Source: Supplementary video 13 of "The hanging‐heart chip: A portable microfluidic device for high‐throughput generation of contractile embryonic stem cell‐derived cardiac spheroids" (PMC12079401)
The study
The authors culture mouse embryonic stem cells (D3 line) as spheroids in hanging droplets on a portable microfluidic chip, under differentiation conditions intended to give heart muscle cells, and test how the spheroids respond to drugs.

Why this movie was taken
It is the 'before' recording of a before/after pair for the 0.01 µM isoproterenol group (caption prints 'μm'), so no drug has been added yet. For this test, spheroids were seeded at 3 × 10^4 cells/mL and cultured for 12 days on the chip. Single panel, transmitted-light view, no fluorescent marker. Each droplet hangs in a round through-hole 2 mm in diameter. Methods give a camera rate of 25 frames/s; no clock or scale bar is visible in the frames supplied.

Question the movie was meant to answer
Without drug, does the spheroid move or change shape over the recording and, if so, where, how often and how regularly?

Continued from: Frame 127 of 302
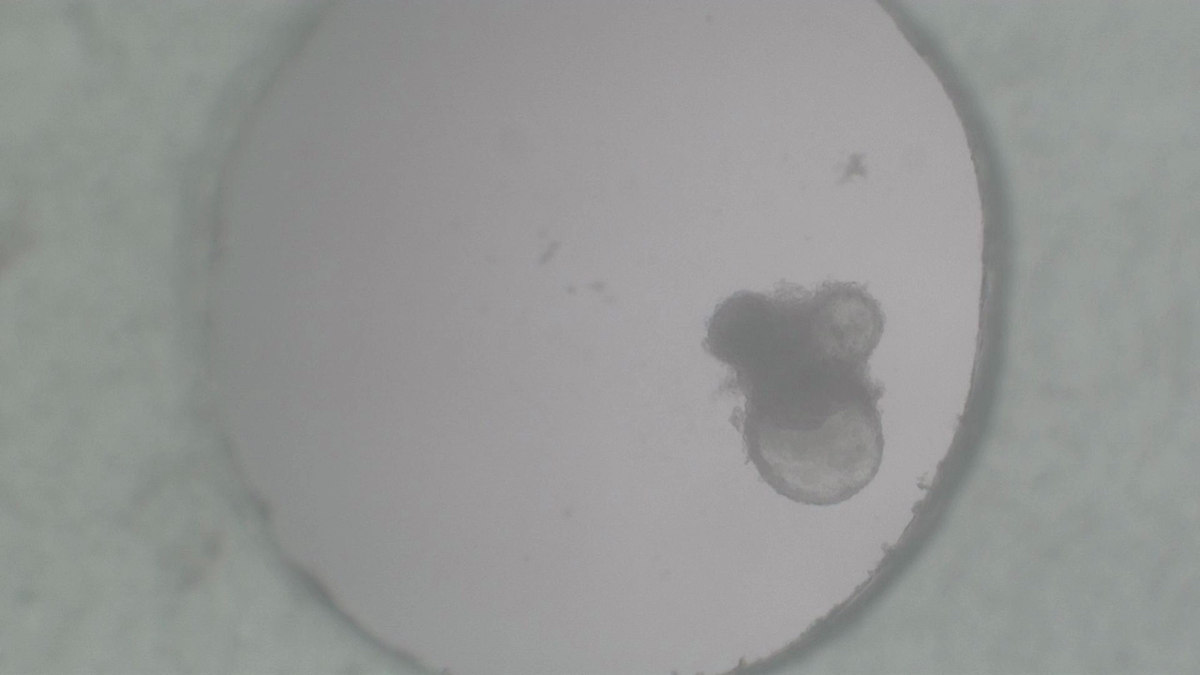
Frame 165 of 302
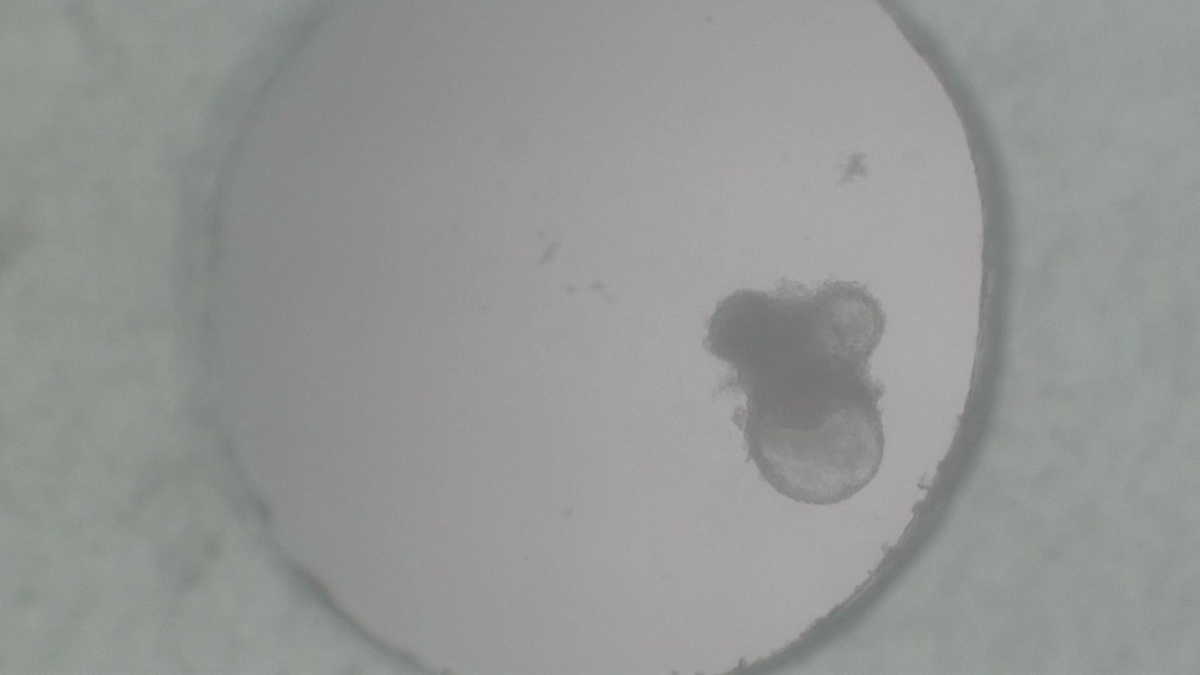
The embryoid body beats three times in this interval of about 1.3 s. Two contractions run their full course, and the third is just past its peak in the current frame. Each pulls the large cyst's flank toward the rim by the same 8 µm or so, narrows the cyst, and lets it spring back to the same resting outline.

The upstrokes remain about half a second apart, so eleven have now been seen at close to 120 per minute without a pause. The tissue spends roughly a third of each cycle more than half contracted, then recoils and rests before the next beat.

Such steady firing suggests a stable pacemaker. In stem-cell-derived heart cells, spontaneous firing depends on membrane currents together with calcium release from internal stores (PMC3883750), but which mechanism sets the rate here cannot be read from movement alone.

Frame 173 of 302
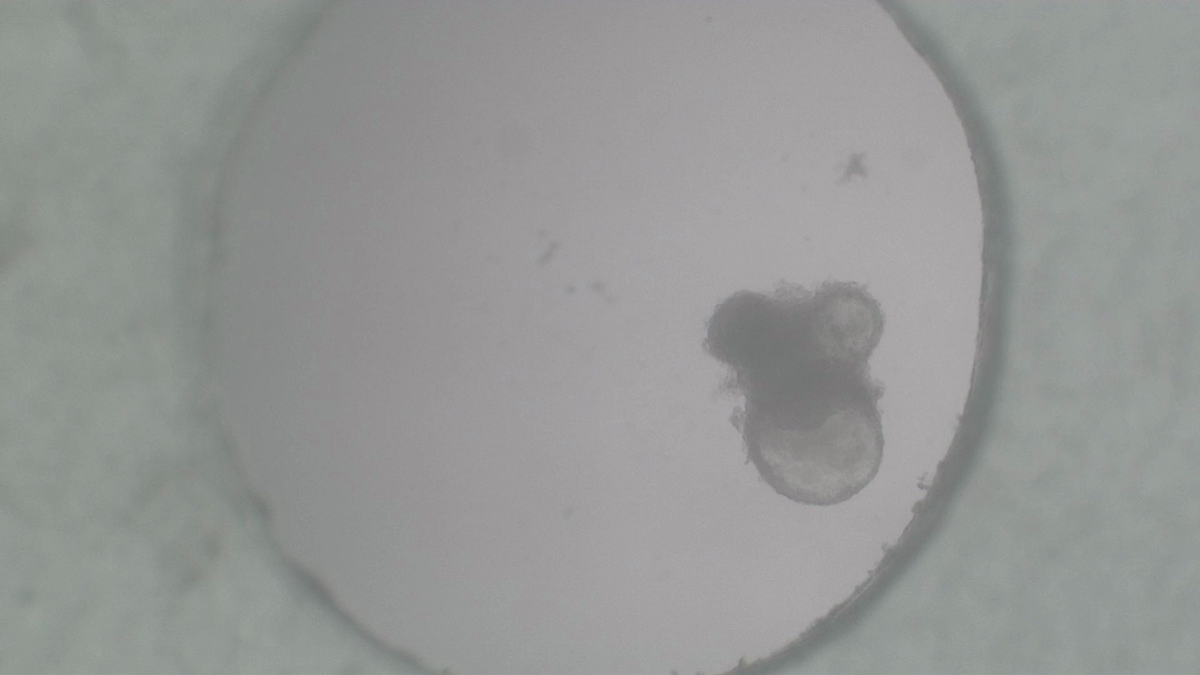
The embryoid body relaxes from the eleventh contraction. In this interval of about 0.27 s the far wall of the large cyst moves back outward, the small cyst's rim-facing edge withdraws by about 3 µm, and the dense lobe swings back several micrometres, all reaching their resting positions before the end.

Relaxation involves the whole body, but by different amounts: most at the large cyst's flank, less at the small cyst and least at the rim-facing side of the neck. This gradient fits a source of force near the flank, with tissue farther away being dragged.

The patch is now in its short rest, when calcium should be low and the pacemaking cells drifting toward threshold. Nothing in the interval departs from the steady rhythm so far.

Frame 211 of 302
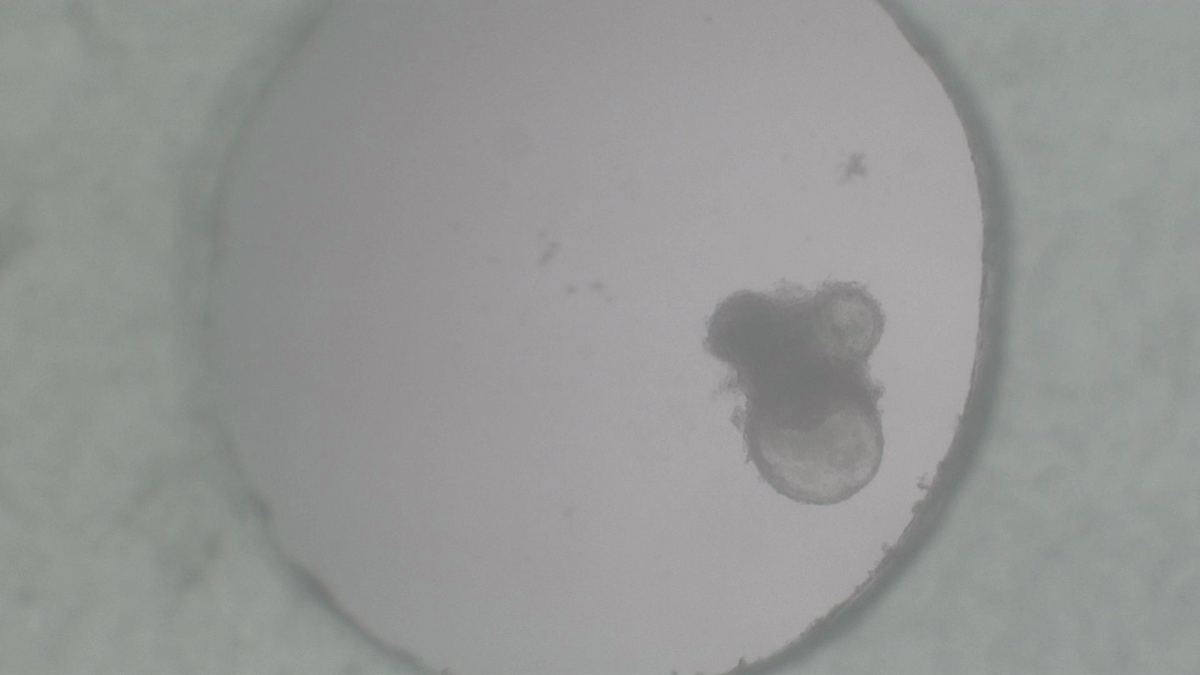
The embryoid body contracts three more times in about 1.3 s, so fourteen upstrokes have now been seen. Two beats are complete, and in the current frame the third is rather more than half relaxed. The large cyst's flank and the dense lobe repeat the same path each time, while the rim stays put.

The beat-to-beat interval stays near 0.5 s. Its scatter is only about half a camera frame, so much of it may come from timing each upstroke on a 40 ms clock; the tissue itself may be more regular than it looks.

The constant size of the displacement also argues against fatigue or a gradual loss of coupling. The contractile tissue is keeping up easily with its own pacemaker over several seconds.

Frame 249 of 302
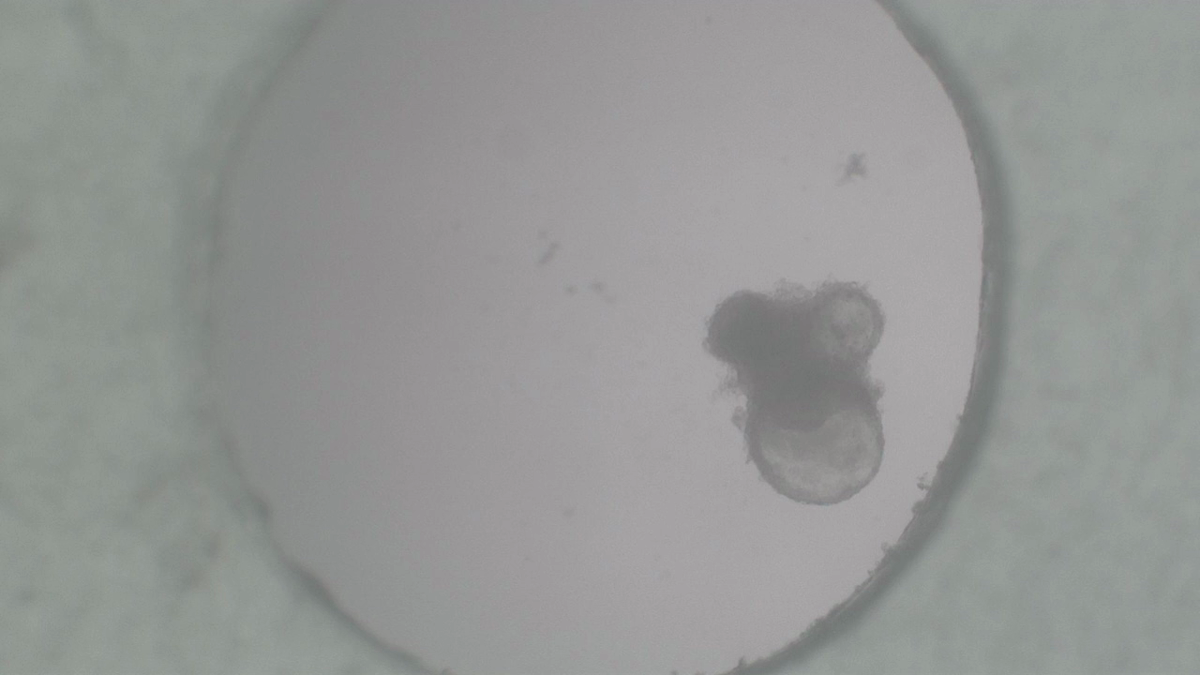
The embryoid body completes one relaxation, beats twice more in full, and is about halfway up a third contraction in the current frame, all within about 1.3 s. That makes seventeen upstrokes at an unchanged rate of close to 120 per minute.

First and last views look much alike because both catch the body partly contracted, once while letting go and once while tightening. The muscle's state differs in the two: calcium should be falling in the first and rising in the second.

Between beats the outline returns to the same resting position. The cysts do not visibly swell or empty, so any fluid pumping across their walls is too slow to matter here, and the movement can be ascribed to contraction and recoil.

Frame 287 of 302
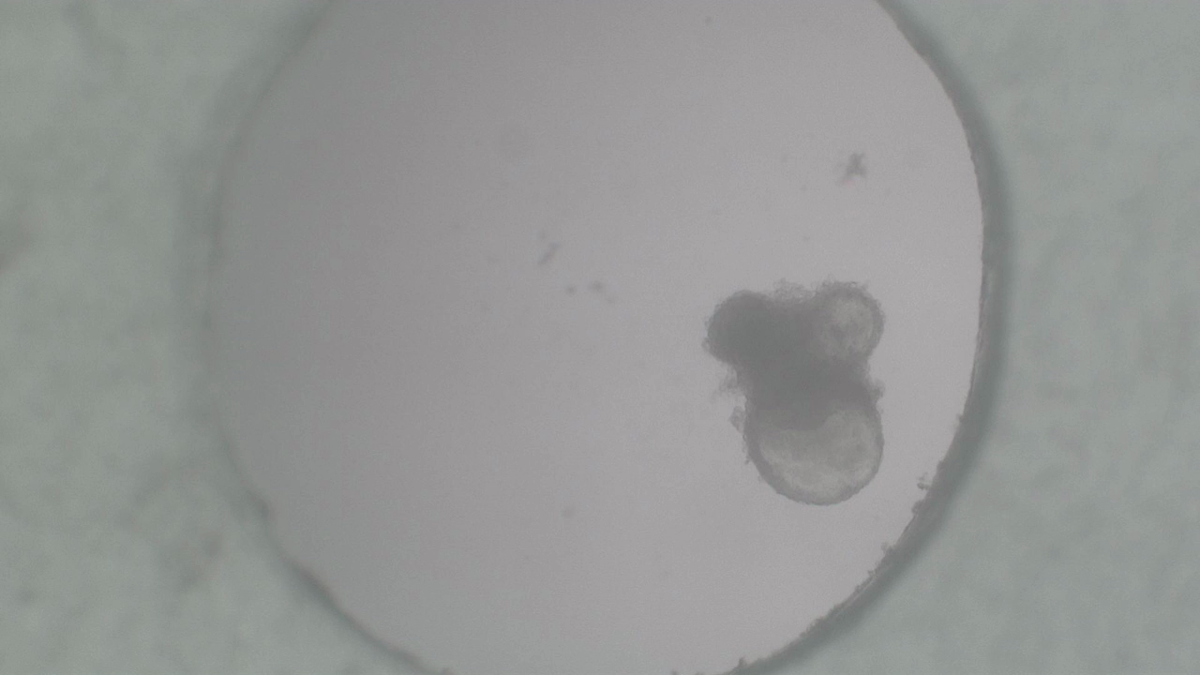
The embryoid body finishes the contraction that was under way, then contracts and relaxes twice more in about 1.3 s, reaching nineteen upstrokes. In the last quarter second the large cyst's wall away from the rim moves outward by a few micrometres. This is the recoil after the latest contraction, and by the current frame the body is almost at rest.

Tension in the wall rises as the muscle shortens and falls as it lets go, so outward movement at this flank marks relaxation. The rim-facing side of the neck barely moves through the cycle, which suggests that it is stiff, heavy or held by opposing forces; movement in the picture cannot say which.

The interval adds no change in rate or size. The patch still fires at about two beats per second.

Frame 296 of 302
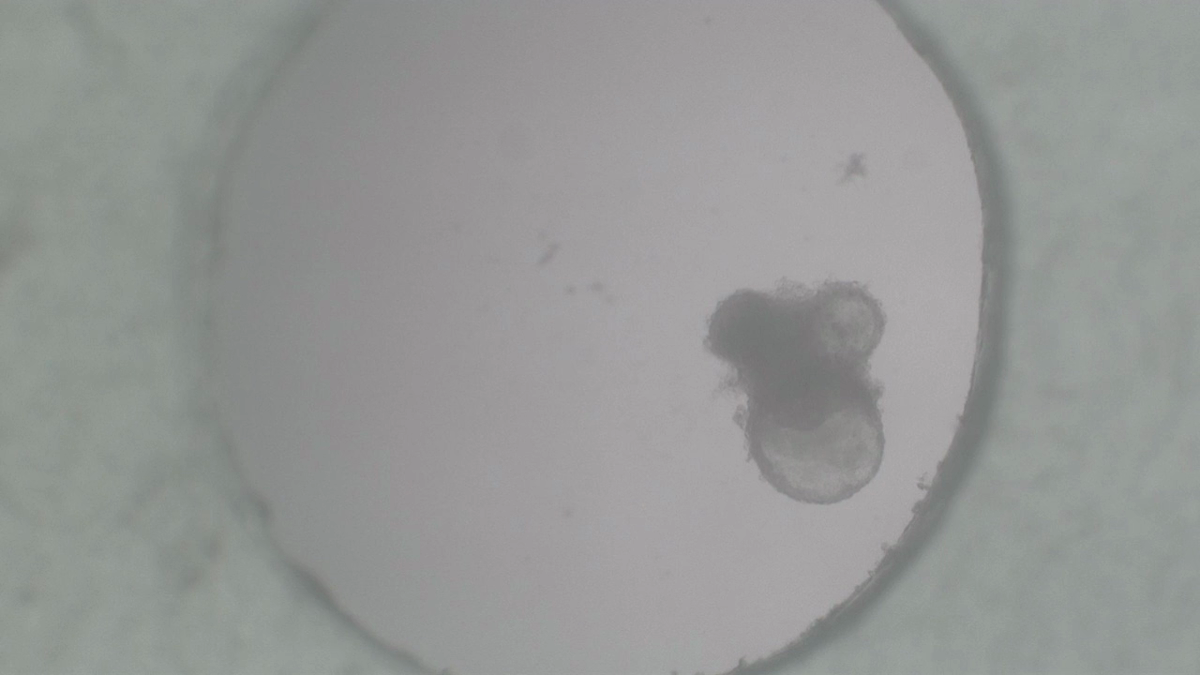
The embryoid body contracts again. After most of this 0.3 s interval at rest, the large cyst's wall away from the rim moves inward, and the dense lobe and both cysts shift slightly nearer the rim. The twentieth upstroke is at or close to its peak in the current frame.

The inward movement is the active phase: actomyosin in the contractile patch shortens and draws the flank toward the rim-facing side of the neck, shortening that distance by about 7 µm, or 2%. The shared shift toward the rim is the swing that accompanies each beat.

Averaged over the beats so far, the flank begins to move about 0.02 s before the dense lobe and small cyst. Excitation may start near the flank and spread, or the more distant lobes may simply follow with a mechanical delay.

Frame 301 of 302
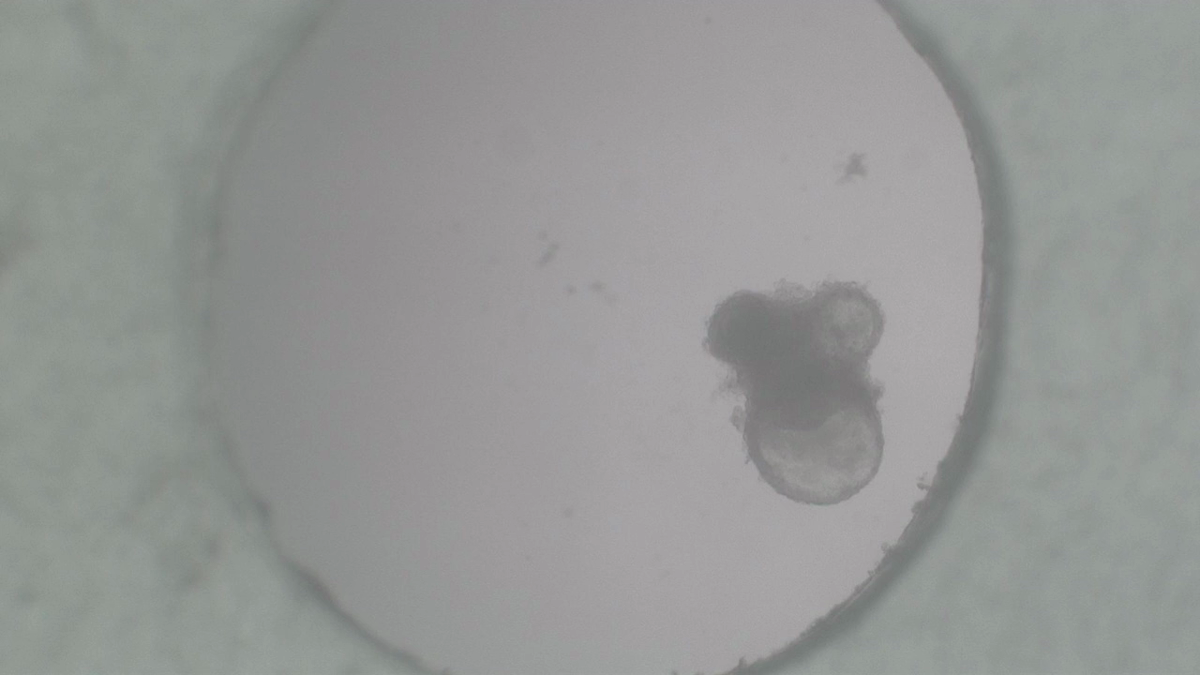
The embryoid body relaxes in the last fifth of a second. The large cyst's wall away from the rim moves outward by several micrometres and the dense lobe swings back, but the recoil is only about four-fifths complete when the recording ends.

Across about 10 s this body has made twenty upstrokes and finished one contraction already in progress at the start. The mean interval is 0.49 s, or about 121 beats per minute, with about 4% scatter, and neither the rate nor the size of the beat drifts. Contraction is strongest at the large cyst's flank near the neck and carries the rest of the body with it.

Regular, spontaneous, fully reversing contractions at this rate make working heart muscle very likely, although no marker identifies the cells. The recording gives a clear rate to compare with isoproterenol, provided that it is the drug-free recording its label claims.

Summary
This embryoid body, about 0.6 mm long, joins a dense, many-layered cell mass to two thin-walled cysts, probably fluid-filled and epithelial. It beats spontaneously throughout. Over about 10 s (25 camera frames/s, with every sixth file frame a repeat) it makes 20 contractions, about 121 per minute. Each shortens the tissue within roughly 0.1 s, relaxes more slowly, and lasts about 0.18 s at half height, as expected if calcium release triggers actomyosin and slower calcium removal lets it go. The large cyst's flank away from the rim, near the neck, moves most, up to 8 µm. The dense lobe moves about 6 µm and the small cyst about 3 µm, while the rim-facing side of the neck moves only about 1 µm. The large cyst narrows by about 3 µm between its side walls and the whole body swings slightly toward the rim. The resting outline is the same after every beat, with no growth, swelling or collapse. Heart muscle is very likely, but no marker identifies it.

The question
Yes. The spheroid moves and changes shape, and it does so regularly. The movement is greatest at the large cyst's flank near the neck (compare frames 52, 58 and 68), and it recurs every 0.49 s with a scatter of about 0.02 s, much of which could be camera timing. There are no skipped beats, no pauses and no trend in rate or size. The rate falls between those reported for other mouse stem-cell preparations, from about 43 per minute in purified cells (PMC4575154) to about 230 per minute in embryoid bodies (PMC3732289). Whether 121 per minute is truly the drug-free rate depends on the label, discussed next.

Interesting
First, the movie captioned as 'after 1 µM isoproterenol' (video 16) appears to show this same three-lobed body, with matching lobes, cysts and fringe, yet it beats only five times in 10 s. The movie captioned as this one's 'after' shows a differently shaped body with one obvious cyst. Isoproterenol should speed beating, so captions may have been exchanged, and the present movie could be the treated recording. I am fairly confident that the body is the same, and have only moderate confidence in the exchange; cooling, handling or desensitisation could also slow it. The original file times, or a washout and β-blocker test, would settle it.

Second, the flank near the neck leads the dense lobe and small cyst by about 0.02 s on average. It may hold the pacemaking or main contractile patch, or distant lobes may follow with a mechanical lag. Confidence is low to moderate. Faster calcium or voltage imaging would show whether excitation travels, blebbistatin would remove the mechanical part, and troponin T staining would locate the muscle.

Third, two cysts share the beating mass. Medium conditioned by extraembryonic endoderm makes beating areas more likely in embryoid bodies (PMC2958120), so cyst endoderm might have helped heart muscle form nearby. The cysts need not be yolk-sac-like, since cystic embryoid bodies in one study resembled embryonic endoderm and fetal liver more than yolk sac (PMC4454777). I am confident there are two cysts, but their identity is a guess. AFP and SOX17 staining with wider expression profiling, and ouabain to test ion-driven filling, would help.

